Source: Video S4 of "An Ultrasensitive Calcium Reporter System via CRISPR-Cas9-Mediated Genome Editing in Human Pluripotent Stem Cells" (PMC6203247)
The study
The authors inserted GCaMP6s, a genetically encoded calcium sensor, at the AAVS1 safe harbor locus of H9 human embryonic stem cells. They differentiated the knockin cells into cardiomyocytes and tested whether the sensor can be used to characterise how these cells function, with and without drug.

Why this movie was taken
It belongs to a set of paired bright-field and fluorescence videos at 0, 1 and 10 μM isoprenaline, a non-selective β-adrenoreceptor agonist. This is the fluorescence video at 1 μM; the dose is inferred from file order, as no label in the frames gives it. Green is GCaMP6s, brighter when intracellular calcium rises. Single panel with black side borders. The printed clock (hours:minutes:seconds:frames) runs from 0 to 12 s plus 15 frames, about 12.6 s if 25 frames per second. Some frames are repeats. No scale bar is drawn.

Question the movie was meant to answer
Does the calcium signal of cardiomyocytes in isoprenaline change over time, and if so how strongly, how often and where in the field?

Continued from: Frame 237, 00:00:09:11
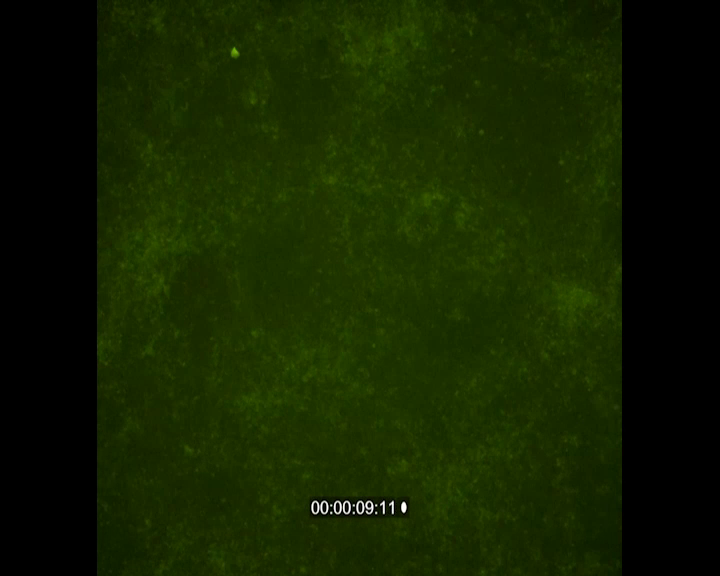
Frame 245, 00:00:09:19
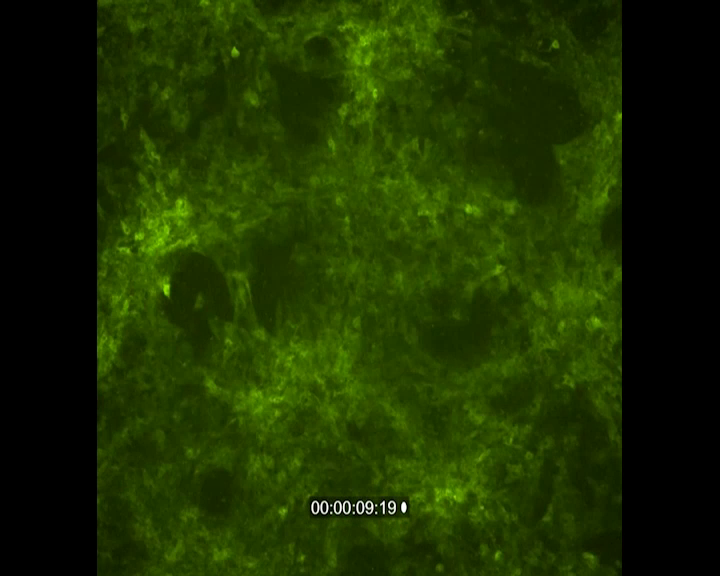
The sheet fires its fifth beat on schedule, with cardiomyocytes across the field again raising cytosolic calcium nearly together. GCaMP6s is above rest at clock 09:14, jumps by 09:16 and is brighter still at 09:19, an upstroke of at least 0.2 s. Half-rise puts the four intervals at 2.23 to 2.28 s, or about 27 beats per minute at 25 frames per second, with no drift in rate. So steady a rhythm suggests a stable pacemaker source, though not whether isoprenaline set its rate.

The rise in brightness stays within a few percent from beat to beat, with no strong-weak alternation, so the sarcoplasmic reticulum probably refills adequately between beats. The resting glow has sunk by about a tenth since the start, but tissue-free gaps and the steady body have faded similarly, so this is background or bleaching rather than falling diastolic calcium.

At 09:14 the rim cell, the strand and the patch near the upper edge have made a fifth or more of their own rise, while the patch near the lower edge has made about a tenth. This order recurs in every beat and does not follow brightness, so excitation probably arrives from the oval and upper-edge side; whether the pacemaker lies inside the field remains open.

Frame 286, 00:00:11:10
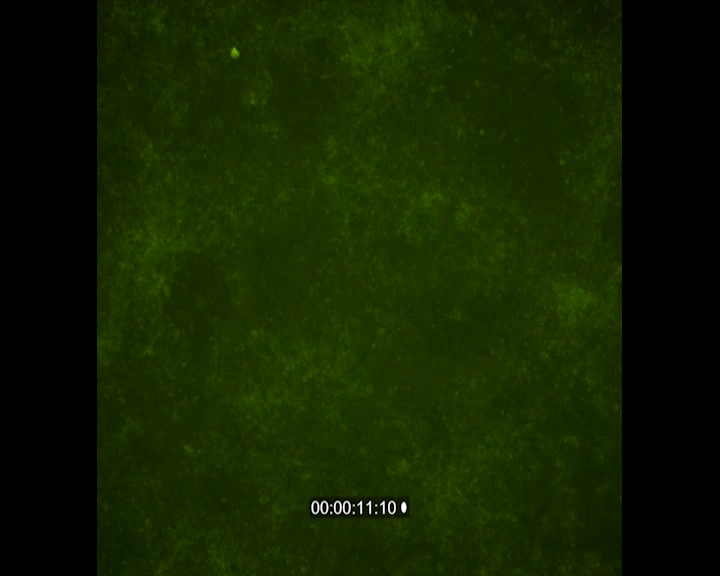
The cardiomyocytes clear the calcium of their fifth beat and return to diastole on the usual schedule. GCaMP6s is still near peak at clock 10:01, about half a second after onset, clearly lower by 10:08 and mostly gone by 10:14, roughly 1.0 to 1.1 s after onset at 25 frames per second. A faint tail at 10:21 is almost lost by 11:03. Coarse sampling cannot separate this from the 1.2 s noted for earlier beats, so reuptake has not measurably sped up.

The strand fades with the sheet, while the compact cycling cell near the upper edge lags again, with about 60% of its own rise left at 10:08 against half elsewhere. The rim cell, among the brightest at peak, is the last to disappear around the oval. A patch on the far side from the oval keeps a soft glow at rest although it was not the brightest at peak. Thicker tissue, out-of-focus light or higher resting calcium could explain that.

No sixth beat has begun by 11:10, about 1.9 s after onset; the established rhythm would put it near 11:18 to 11:20.

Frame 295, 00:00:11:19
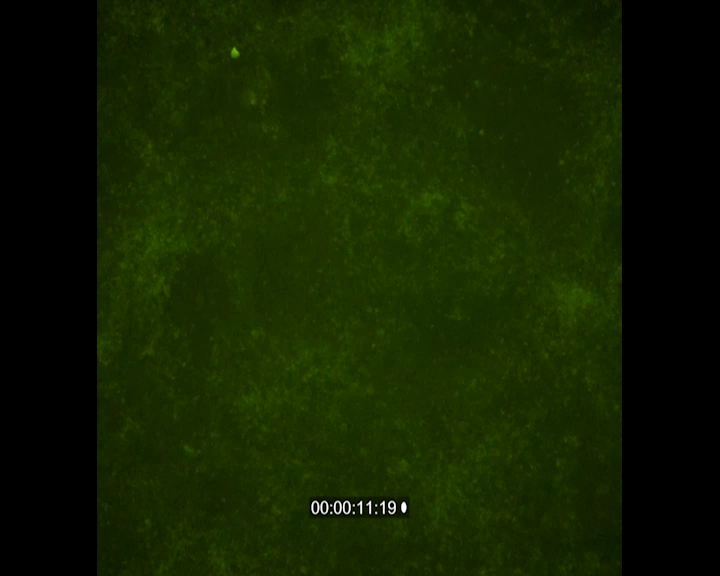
The sheet stays in diastole up to the moment its sixth beat is due. GCaMP6s shows no sustained rise through clock 11:19 in the rim cell, the strand, the patch near the upper edge or the patch near the lower edge. The edge of the dark oval looks marginally clearer at 11:19, but this is no larger than flicker and cannot be called an onset.

At 25 frames per second, 2.2 to 2.3 s have passed since the fifth onset, which matches the earlier intervals, so the beat is not yet late. Pacemaker currents are probably bringing some cells toward threshold, but membrane voltage is invisible to this sensor until calcium enters. The sheet also shows no small local calcium rises during the wait, so there is no sign of large spontaneous release from the sarcoplasmic reticulum, which strong β-adrenergic drive can provoke in cardiomyocytes. Brief, subcellular sparks would probably be missed here.

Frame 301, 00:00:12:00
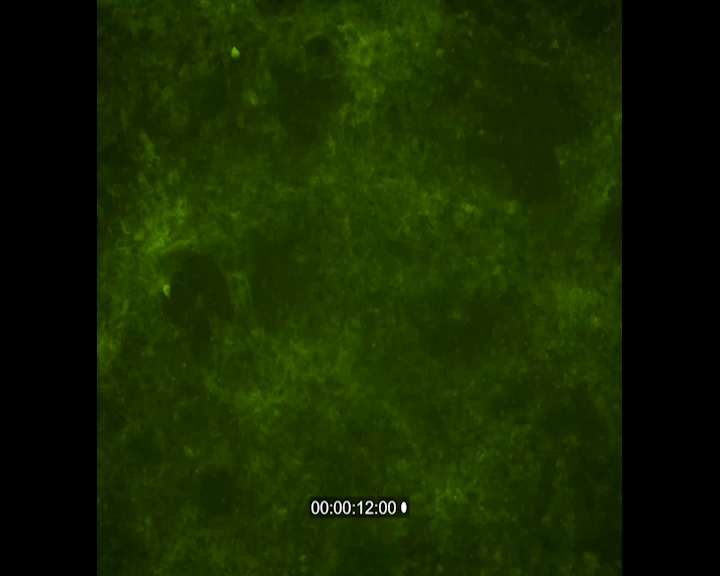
The sheet begins its sixth beat on time, with cardiomyocytes across the field again raising cytosolic calcium, presumably by L-type entry and sarcoplasmic reticulum release. GCaMP6s is still at rest through clock 11:20 and by 11:21 has made about a third of its usual rise. Timed early in the upstroke, the fifth interval is about 2.24 s at 25 frames per second, so the five intervals stay close to 2.25 s, or 27 beats per minute, with no drift in rate.

From 11:21 to 12:00 GCaMP6s does not change because one image is held, so the apparent pause in the upstroke says nothing about calcium release.

In that image the rim cell, the strand and the patch near the upper edge have reached about 40% of their usual peak, the patch near the lower edge about a quarter, and the small cell inside the oval, just visible, about a fifth. The sixth beat thus follows the order of the others, with excitation probably reaching the oval and upper-edge side first. The dark areas stay silent for a sixth beat, as gaps would.

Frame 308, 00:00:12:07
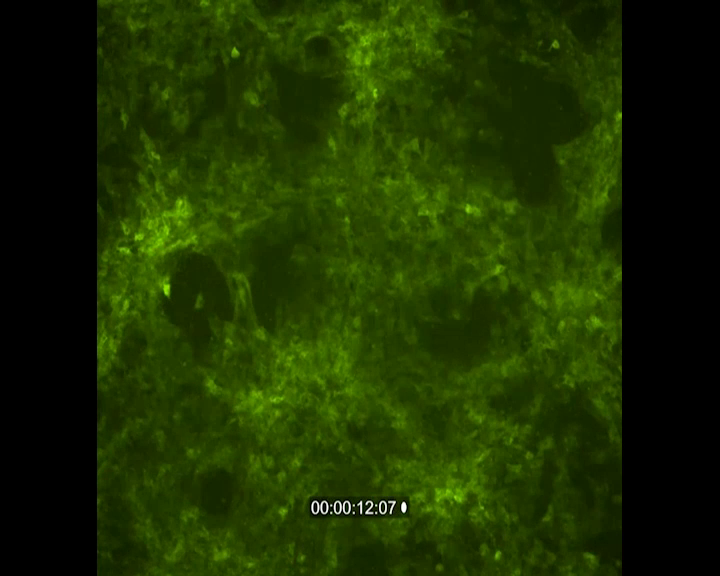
The cardiomyocytes carry their sixth beat from early upstroke to full peak, with calcium release still outpacing removal until about clock 12:03. GCaMP6s, partway up at 12:00, jumps across the field to about 70% of its rise at 12:02 and reaches its peak level at 12:03. Nearly the same image is then held through 12:07, so the length of this plateau cannot be read.

The earlier image was held longer than usual and the next ones came quickly, so the upstroke's steps are distorted. From onset near 11:21 the rise still takes about 0.3 s at 25 frames per second, similar to earlier beats, and its peak matches that of the fifth, so neither release nor store filling has visibly changed. Sensor kinetics probably stretch it as before.

The small cell inside the dark oval and the compact cycling cell near the upper edge follow the sheet but lag: at 12:02 they have made about half of their own rise while the cells around the oval have made nearly 80%. The sharply bounded areas stay dark, and the steady body hardly changes.

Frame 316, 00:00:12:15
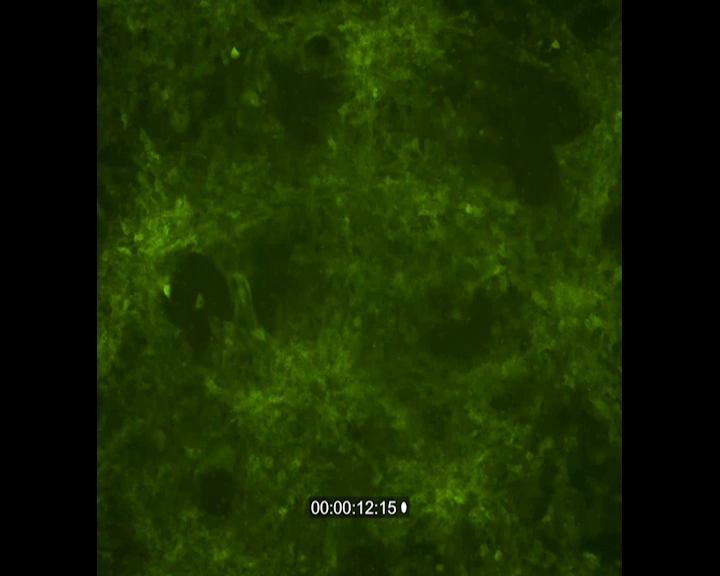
The cardiomyocytes tip from the plateau of their sixth beat into its main fall, as calcium removal, probably by SERCA and the sodium-calcium exchanger, overtakes release. GCaMP6s is near peak at clock 12:08, softens from about 12:10 and is distinctly lower by 12:14 to 12:15, about 0.8 s after onset at 25 frames per second. Earlier beats turned down at a similar point, so the transient shows no measurable shortening.

The strand and the patches around the dark oval and near the upper and lower edges dim together, while the steady body hardly changes, so this is not a loss of illumination. Considerable signal remains at the last frame, so the final return to diastole is not recorded.

Across the movie, the sheet fires six similar, field-wide transients at a regular 27 or so beats per minute. GCaMP6s thus reports rhythm and synchrony well, but isoprenaline's effect on rate, amplitude or reuptake can be judged only against the untreated and 10 μM cultures.

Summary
The culture is a coupled sheet of stem-cell-derived cardiomyocytes. In such cells, pacemaker currents bring membranes to threshold, L-type calcium entry triggers release from the sarcoplasmic reticulum, and SERCA and the sodium-calcium exchanger clear the cytosol. GCaMP6s shows only the calcium step; channels, pumps and voltage are inferred.

The sheet starts in late diastole (00:00) and fires six field-wide transients, first seen at 00:13, 02:18, 05:01, 07:06, 09:14 and 11:21. Each rises over about 0.3 to 0.4 s, turns down about half a second after onset, and, where the fall is recorded, has lost most of its signal by 1.0 to 1.3 s. The sheet then rests until the next beat. The sixth is still falling at 12:15, when the movie ends. The size of the rise stays within a few percent, so release and store refilling are probably stable. Resting glow sinks by about a tenth, but so do tissue-free gaps, which points to background or bleaching. Slow sensor kinetics likely stretch every transient.

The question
Calcium changes strongly and repeatedly: mean brightness rises by about 40% over rest, and nearly doubles in bright patches. The sheet fires every 2.23 to 2.28 s, about 27 beats per minute if the clock runs at 25 frames per second, without drift. Nearly all the tissue takes part; the exceptions are the dark areas, which bright-field videos show as smooth openings in the sheet, and one steady bright body. In every beat the oval and upper-edge side leads the opposite side by roughly 0.05 s, so a fast wave probably crosses the field. Images change only about every 0.1 s, so this lag is inferred from how far each patch has risen.

This movie alone does not show what isoprenaline did. The companion fluorescence videos of the same field help: beats come every 3.7 to 3.9 s (16 per minute) in the presumed untreated video and every 2.0 to 2.1 s (29 per minute) in the presumed 10 μM video, and the paired bright-field videos twitch at similar rates. If file order gives the dose, 1 μM raised the rate by about two thirds and 10 μM added little. That fits near-saturation: in other stem-cell-derived cardiomyocytes the half-maximal dose for rate is 18 nM (PMC11190318). From half-rise to half-fall the transient takes about 0.85 s untreated, 0.67 s here and 0.83 s at 10 μM, so faster clearance at 1 μM is possible but does not grow with dose. One culture without repeats cannot settle this.

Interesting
1. The small cell inside the dark oval rises late and falls late in each beat recorded to its fall, as does a compact cell near the upper edge (compare 07:09 and 08:00). The lag is clear; weak coupling or slow calcium handling could cause it. Staining for connexin 43, troponin and nuclei, with a confocal stack, would show how they connect. Ablating the strand beside the oval would test whether it carries excitation.

2. The activation order repeats here, but in the presumed 10 μM video a different corner leads. The leading pacemaker site may have moved with drug or simply with time. A wider field, a faster camera and voltage recording, with drug washed in and out, would separate these.

3. Patch brightness at peak repeats from beat to beat, which is clear. It could reflect thickness, sensor level or true calcium amplitude. Dividing each transient by its resting signal, after removing background, or using a calcium-insensitive reference fluorophore, would distinguish them.

